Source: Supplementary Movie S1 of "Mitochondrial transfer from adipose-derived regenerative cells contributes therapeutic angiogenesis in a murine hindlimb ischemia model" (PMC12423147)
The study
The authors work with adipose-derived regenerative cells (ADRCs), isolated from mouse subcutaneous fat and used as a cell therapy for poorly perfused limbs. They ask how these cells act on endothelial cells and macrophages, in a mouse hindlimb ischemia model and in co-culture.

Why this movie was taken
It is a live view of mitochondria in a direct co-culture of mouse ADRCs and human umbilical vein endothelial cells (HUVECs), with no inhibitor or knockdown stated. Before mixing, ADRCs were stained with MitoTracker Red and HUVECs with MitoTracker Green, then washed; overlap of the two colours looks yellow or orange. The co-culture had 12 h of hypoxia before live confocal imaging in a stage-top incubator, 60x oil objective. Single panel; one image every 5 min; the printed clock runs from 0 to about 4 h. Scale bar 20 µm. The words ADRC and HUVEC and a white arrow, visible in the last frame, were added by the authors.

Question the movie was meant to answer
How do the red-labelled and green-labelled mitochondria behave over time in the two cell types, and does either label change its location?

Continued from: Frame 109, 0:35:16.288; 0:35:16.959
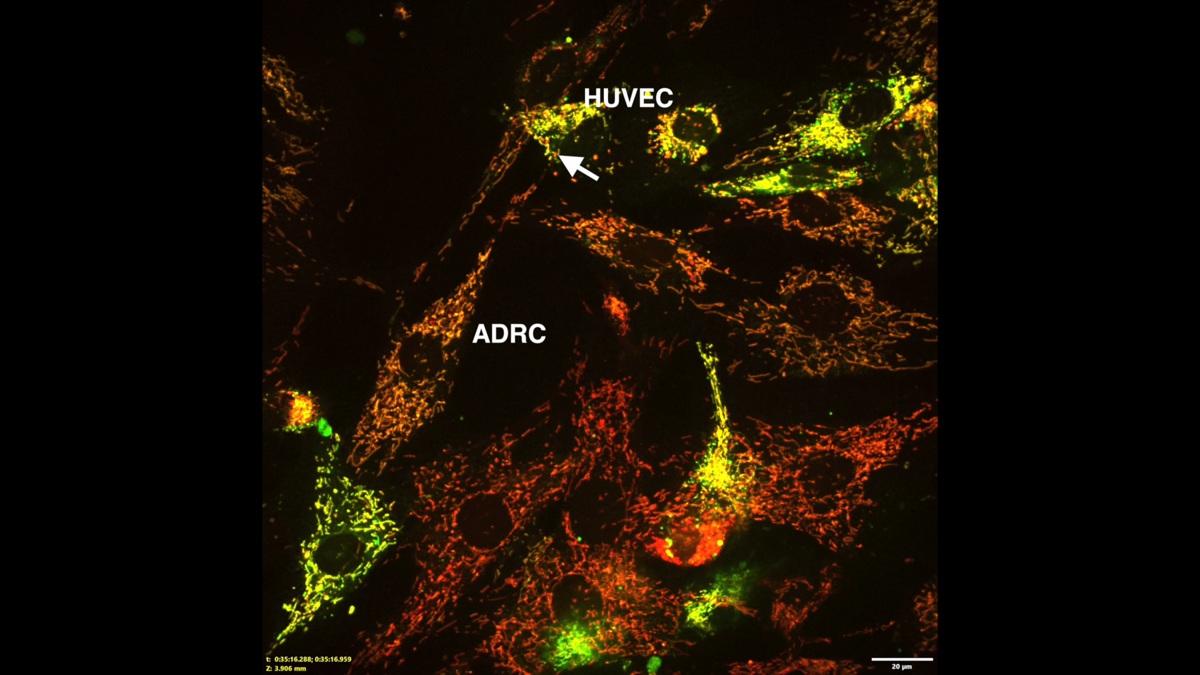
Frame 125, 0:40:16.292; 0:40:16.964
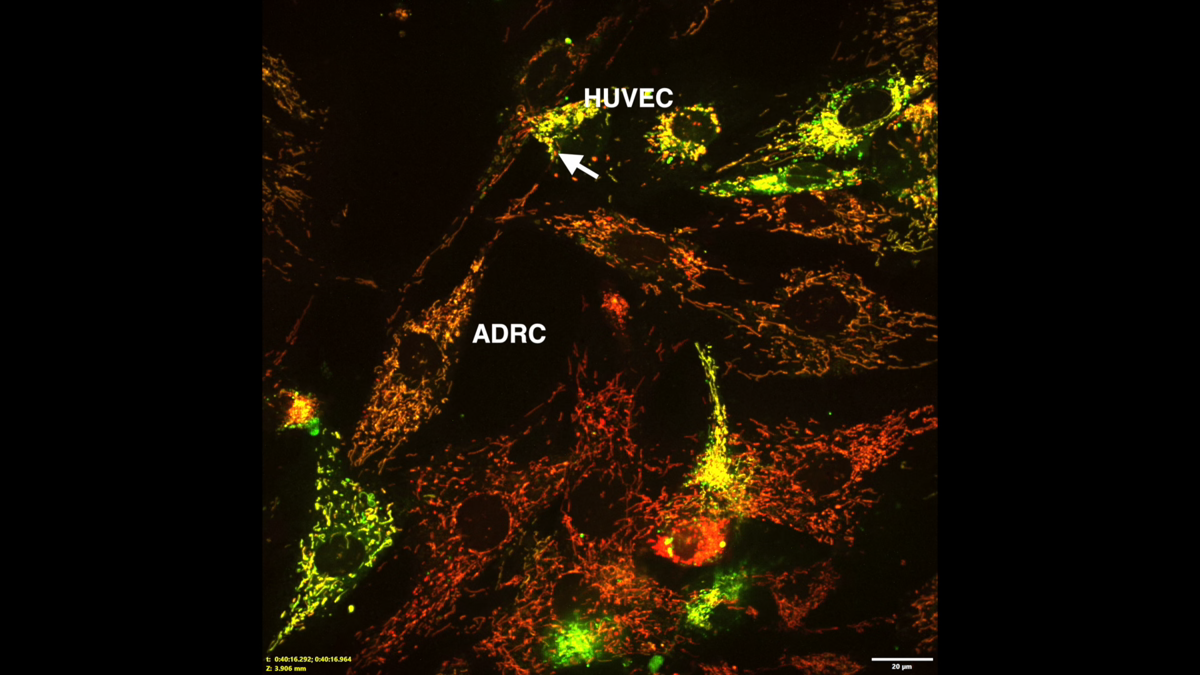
The HUVEC appears to be pulling its own mitochondria back from the edge where the slender Red-rich neighbour runs. Green-rich threads there have withdrawn by roughly 5 µm, leaving mainly Red-rich mitochondria, and that neighbour's loose rows have drawn into a tighter line, as if its process had thinned. Because the two labels separate rather than blend, overlap of two cells explains at least this earlier mixing better than transfer.

The ADRC's row is still sparse just short of the arrow, while the Red-rich spot stays put in the HUVEC's tip, its origin unknown. Crosswise mitochondria stand out again at the narrow part, so they come and go through shuttling or focus.

The Green-rich process keeps its length. The globule-filled cell at its base shows a clearer nucleus ringed by dense Red signal, and its globules stay put; both dyes within it may mark engulfed or degrading material, but their origin is unknown. The blurred Green clump has gone from view, which again favours loose, drifting debris.

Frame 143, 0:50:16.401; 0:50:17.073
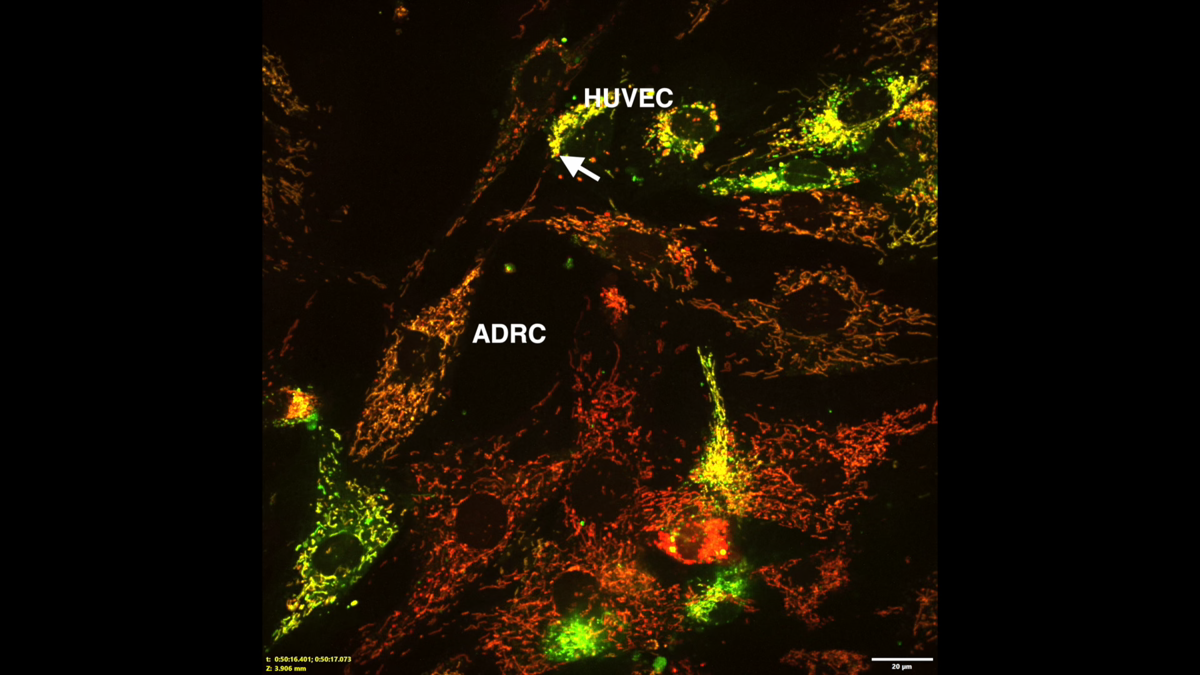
The HUVEC has pulled its mitochondria clear of the slender Red-rich neighbour, probably by retracting that edge. Green-rich threads that overlapped the neighbour withdrew about 6 to 8 µm, nearly all in the first 5 min, leaving a dark gap. Few Green-rich threads stayed behind in the neighbour, so the earlier overlap there was mostly stacked cells, not shared organelles.

The exception is the arrow. There the HUVEC's mitochondria now taper to a point that still carries the Red-rich spot, and a thin Red-rich line again ends just at it. The line rises from where the ADRC's process meets the elongated neighbour's crosswise row, so either cell could be supplying it. A small adhesion or bridge could hold that spot while the rest of the edge retracts, but without a membrane marker this is a guess.

The globule-filled cell's Red signal has massed on one side of its nucleus, and its clustered globules now look like fewer, rounder ones, perhaps vesicles fusing. The Green-rich process keeps its length. The triangular Red-rich network has widened again, so its spreading fluctuates.

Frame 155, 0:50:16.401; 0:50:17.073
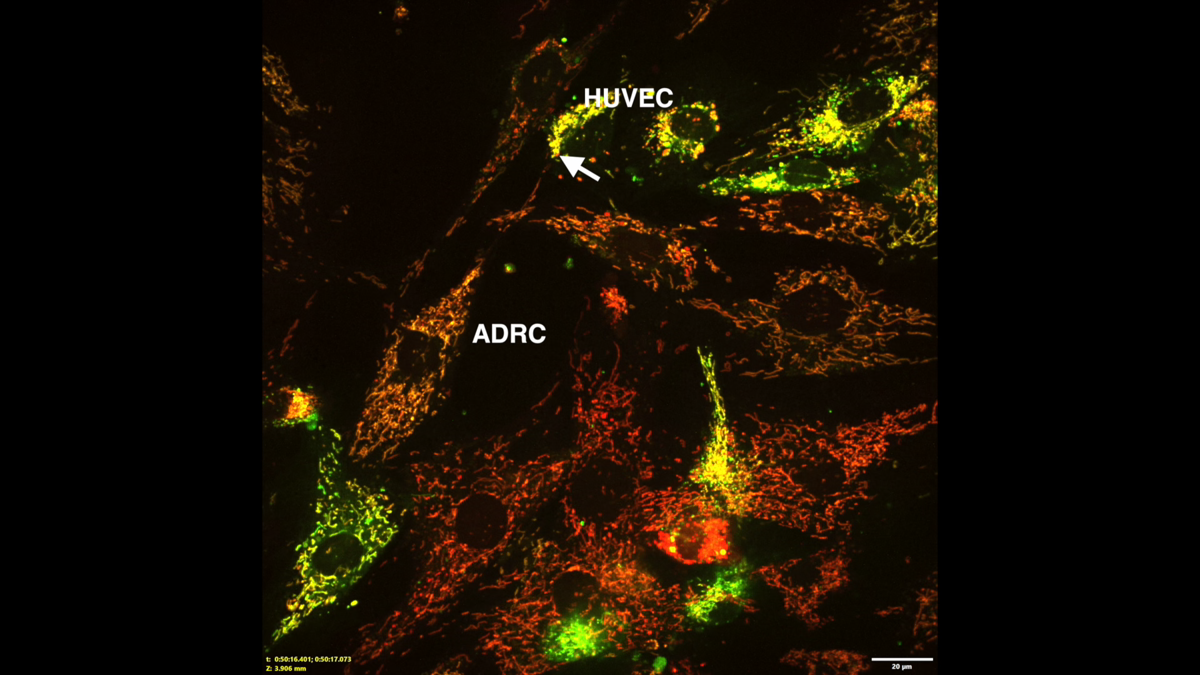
No biological time passes here: the clock is held at about 50 min and every mitochondrion keeps its place, so neither the ADRC's contact with the HUVEC nor any transfer can be judged.

The held view does show that the two cell types differ in mitochondrial state. The labelled HUVEC and its nearest Green-rich neighbour hold mostly short, rounded mitochondria packed close to the nucleus, while the Red-rich cells keep spread, thread-like networks. My opening remark that hypoxia had not generally fragmented the networks therefore fits the ADRCs better than these HUVECs. In other endothelial cells, hypoxia draws mitochondria toward the nucleus, and stress promotes fission, so these two may be strained recipients-in-waiting, though rounding or retraction would crowd mitochondria similarly. Another Green-rich cell keeps threads, so the response is not uniform. Red-rich round spots in the neighbour could be acquired organelles or dye gathered in lysosomes.

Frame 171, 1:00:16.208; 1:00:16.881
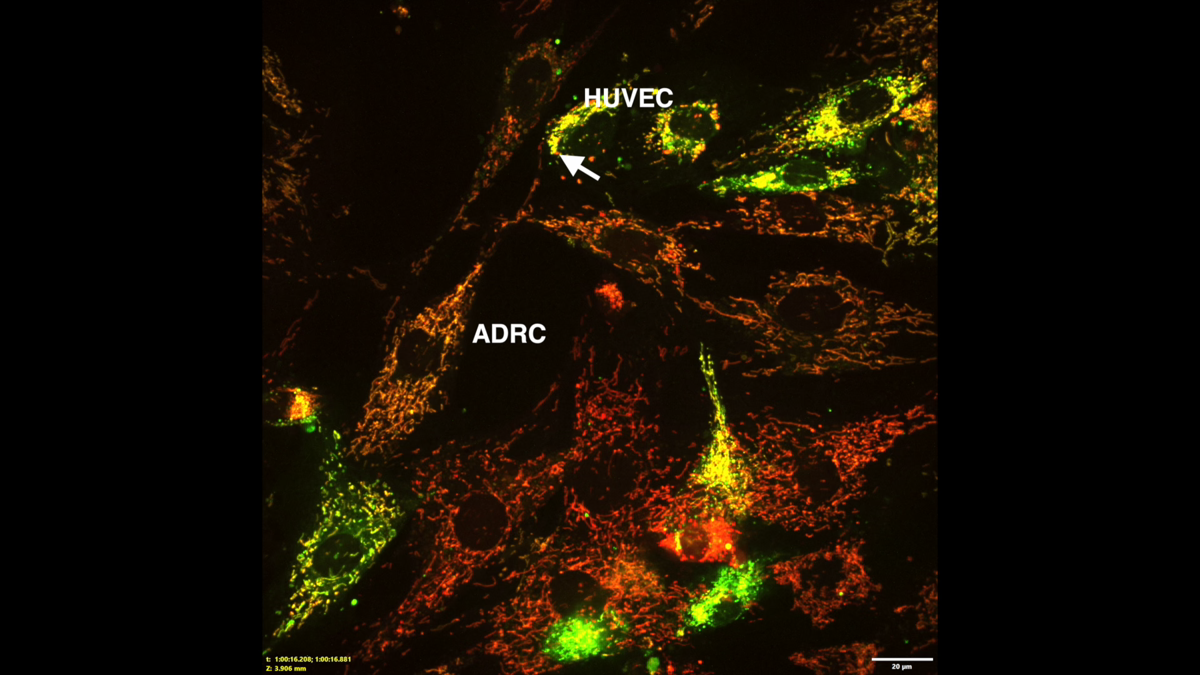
The thin Red-rich row swings aside but leaves the Red-rich spot behind in the HUVEC. The row that ended at the HUVEC's pointed tip now runs beside its edge, a few micrometres away, while the spot stays in the tip, which has become blunter. That favours a spot lying in or stuck to the HUVEC over one merely overlapping it from the ADRC's process. Its entry was never seen, though, and this HUVEC held other Red-rich bodies from the start. The shift also weakens my suggestion that an adhesion or bridge was holding that point. The slender neighbour has moved away from the HUVEC too, with its mitochondria bunched below the nucleus, probably as the cell retracts or migrates.

The triangular Red-rich cell spreads steadily, its network opening into a ring around a dark nuclear space, so it is probably flattening. The Green-rich cell beside the globule-filled cell, which had dimmed and lost its threads, brightens and elongates by several micrometres. It may be extending again, though refocusing would also brighten it.

In the globule-filled cell, one group of globules now forms a streak along the nucleus, suggesting clustering rather than clear fusion.

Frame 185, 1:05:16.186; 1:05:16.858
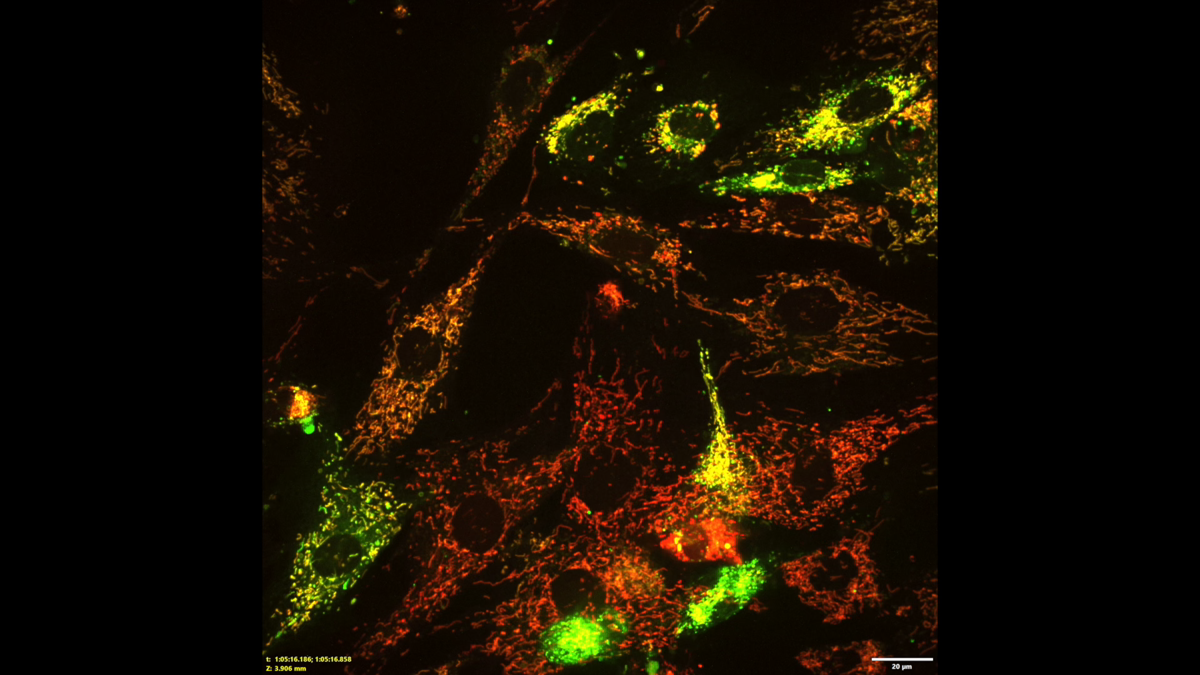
The thin Red-rich process beside the HUVEC persists but has become finer. Its mitochondria now line up almost single file, forming a nearly continuous thread that runs past the HUVEC's edge toward the slender neighbour rather than ending in the HUVEC. Stretching of the process or organelles spacing out along microtubules could produce this, and the path favours passing alongside over delivery at this moment. The HUVEC keeps its mitochondria in a crescent on the side of its nucleus facing that process, and the Red-rich spot at its tip stays where it has been since about 0:20. Other Red-rich spots near it have rearranged; all could be acquired organelles or lysosomal dye.

The Green-rich cell beside the globule-filled cell has lengthened again into a smooth spindle, as a living, spreading cell would. In the globule-filled cell, the streak has broken back into separate globules, so that clustering was reversible. The triangular Red-rich cell keeps its open ring but its network gains no further area, so its spreading may have paused.

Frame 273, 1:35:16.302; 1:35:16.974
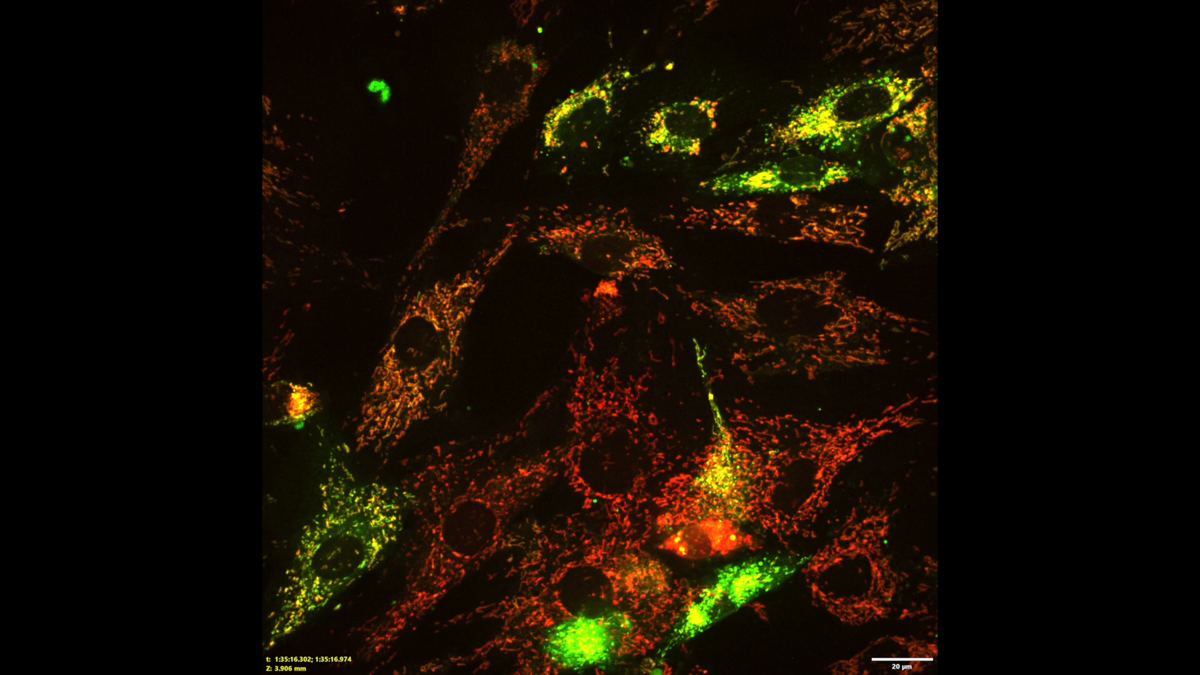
The thin link beside the HUVEC breaks up without disappearing: over this half hour its continuous Red-rich thread becomes a sparse line of separate pieces, a few of which still lie along the HUVEC's edge. The ADRC's denser row ends well short of them, near the elongated neighbour. The process is probably emptying while its track persists, and fission or drift out of focus could add to the gaps. No organelle was seen entering the HUVEC, and its Red-rich spots remain of unknown origin.

The Green-rich spindle is spreading steadily, extending a tapered end about 15 µm to the edge of the triangular Red-rich cell. No dye exchange is visible where they meet.

The long Green-rich process keeps its length, but its mitochondria thin to a sparse line while the dense cluster at its base loosens among Red-rich threads. The cell is probably flattening and withdrawing organelles; distinct threads of each dye still suggest overlap over fusion.

Several Red-rich networks, notably in the cell beyond the process tip, now show shorter pieces, possibly fission from hypoxia or light stress, or altered focus.

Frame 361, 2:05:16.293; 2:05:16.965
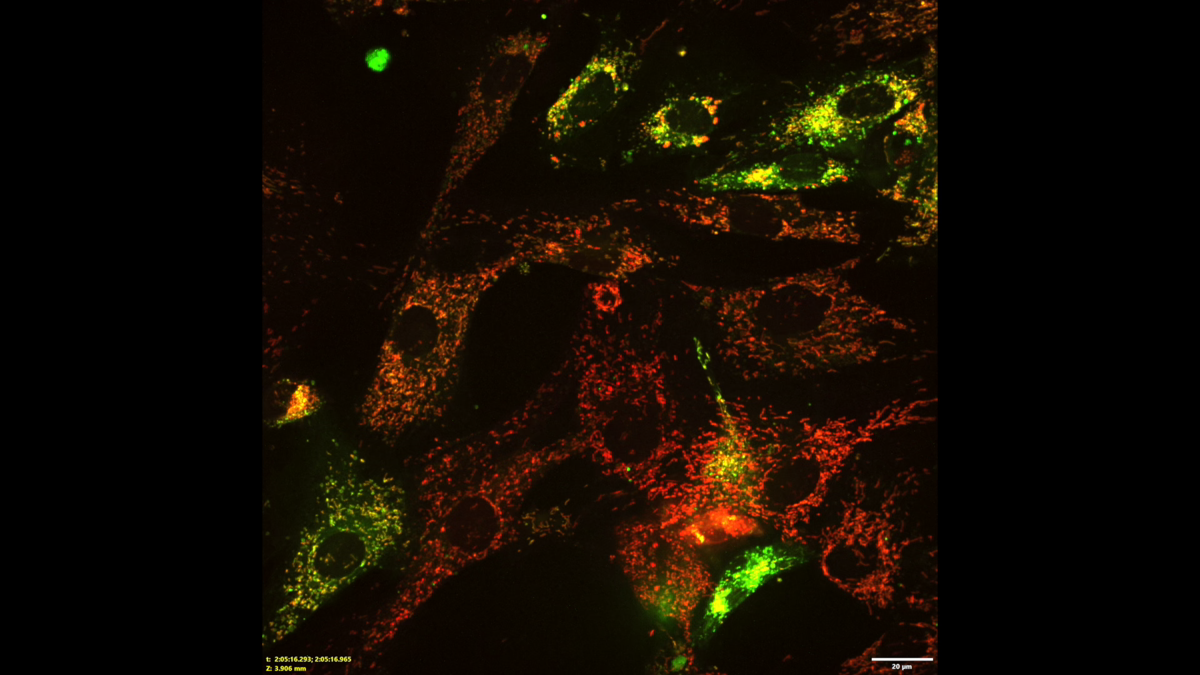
The large Red-rich cell under the Green-bright clump contracts, pulling in its outer cytoplasm and leaving a wide cell-free area. It changes little until about 1:50, then draws its mitochondria toward the globule-filled cell within about 10 min, with little movement after that. Such abrupt retraction probably reflects lost adhesion and actomyosin pull, perhaps from hypoxic or light stress. The Green clump shifts roughly 25 µm with it while fading to a haze, so it was probably attached to or inside this cell, then left focus or broke up. Mitochondria in the contracted cell stay mainly Red-rich, without clear uptake of Green. The patch of double-labelled threads stays behind, so a separate thin cell or left-behind fragment explains it better than uptake by this cell.

The ADRC's link to the HUVEC ends in this interval. A beaded Red-rich line still spans the gap at 1:50, shrinks to a spot or two by 2:00 and is gone by 2:05. The ADRC meanwhile flattens and broadens toward its elongated neighbour, and its threads become shorter, which supports ongoing fission.

Elsewhere, a dense Red-rich knot opens into a ring, possibly around a vacuole, and the Green-rich spindle shortens and curves, perhaps losing support.

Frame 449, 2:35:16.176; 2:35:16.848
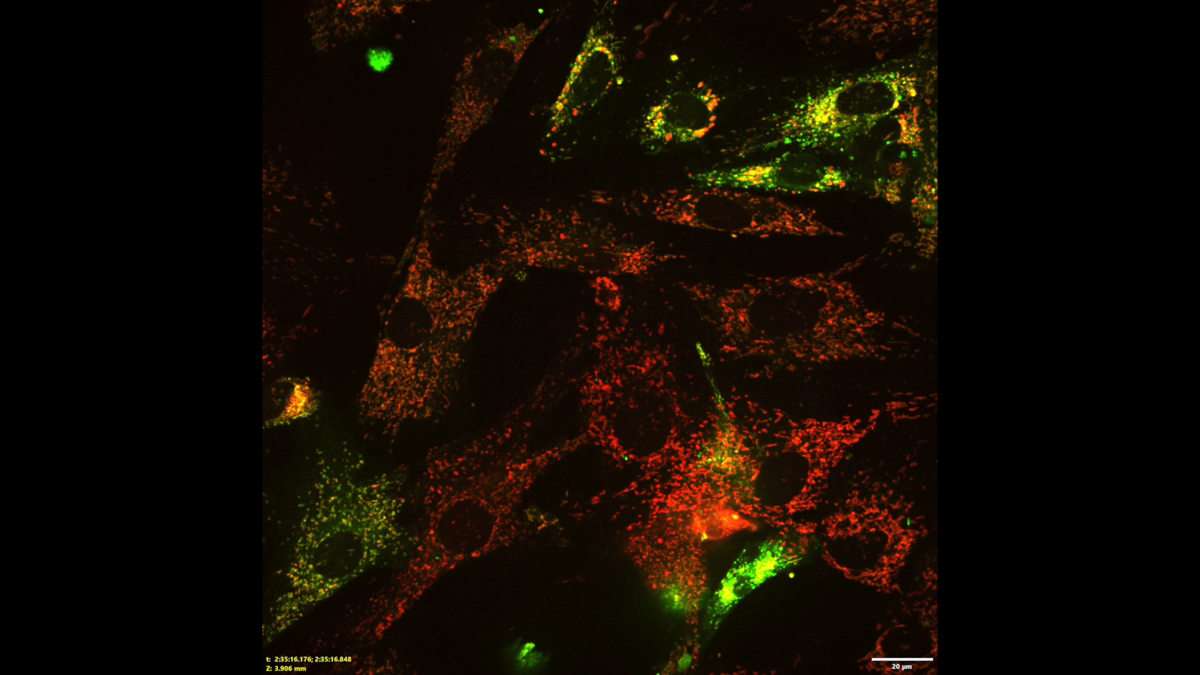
The labelled HUVEC is polarising, probably to migrate. Over the half hour it slims from an oval into a spindle, most visibly toward the end, and its mitochondria stretch ahead of a nucleus that itself moves only a few micrometres. At 2:20 the authors' arrow marks a Red-rich spot well ahead of its dense network, among sparse Green-rich threads, and their ADRC label now sits on the slender neighbour rather than on the cell labelled before. No link between that neighbour and the spot is visible.

The HUVEC's Green-rich neighbour gathers more Red-rich material: rounded bodies beside its nucleus grow in total area from about 23 to 34 µm², while an isolated HUVEC across the field shows no such rise. They could be acquired mitochondria or dye concentrating in lysosomes, and fading Green may exaggerate them.

The elongated Red-rich cell beneath these HUVECs narrows at one end while its nucleus slides about 9 µm the other way, as expected for a rear retracting.

That isolated HUVEC now holds finer, more scattered grains of mitochondria, probably from fission, though weaker focus contributes. The globule-filled cell compacts further, and the contracted Red-rich cell stays contracted. The Green-rich process keeps its length as the cluster at its base dims, without its dye clearly appearing elsewhere. The small Red-rich ring repeatedly opens and re-forms, which suits mitochondria moving around a vacuole.

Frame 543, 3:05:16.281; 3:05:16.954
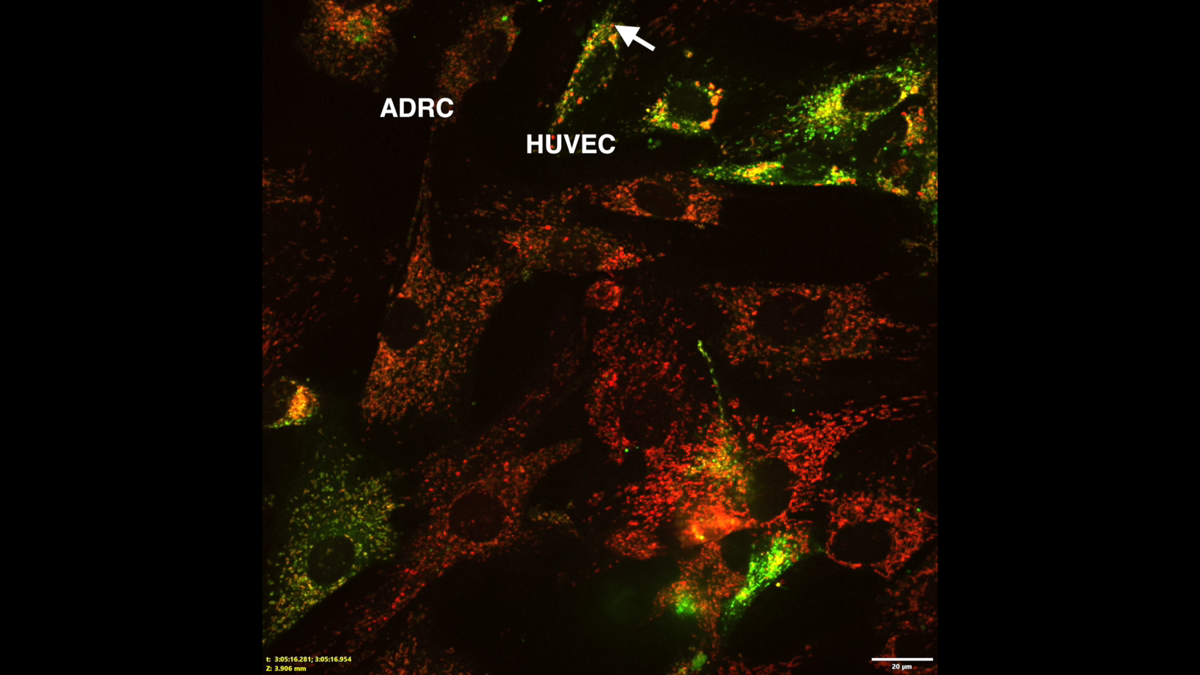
A Red-rich cell near the labelled ADRC appears to take in a Green clump. The clump had stayed in one place until the spreading cell reached it at about 2:50; by 2:55 it lies within the cell's outline as a hollow cluster, and by 3:00 only Green specks remain among dense mitochondria there. Engulfment and breakdown of HUVEC debris fits, though a fragment falling apart on top would look similar.

The elongated Red-rich cell beneath the HUVECs has gone from tapering to moving. Its trailing end pulls in by nearly 40 µm, and its nucleus shifts about 20 µm toward the middle of the field, probably as adhesions release and actomyosin draws the rear forward. Its mitochondria travel with it as a compact cluster.

The cell now labelled ADRC, the slender neighbour, retracts from its lower end, leaving a thin strand, and stays separate from the HUVEC. From 2:45 the arrow follows a small Red-rich spot ahead of the HUVEC's dense network; by 3:05 the spot lies inside it, mostly because the network has advanced while the spot moved about 3 µm. Fine Green-rich threads already reached past it, so it was probably in the HUVEC's thin front all along, and its source is unseen.

The contracted Red-rich cell narrows again, mostly after 2:55, opening a dark gap beside the Green-rich spindle. The Green-rich process keeps its length.

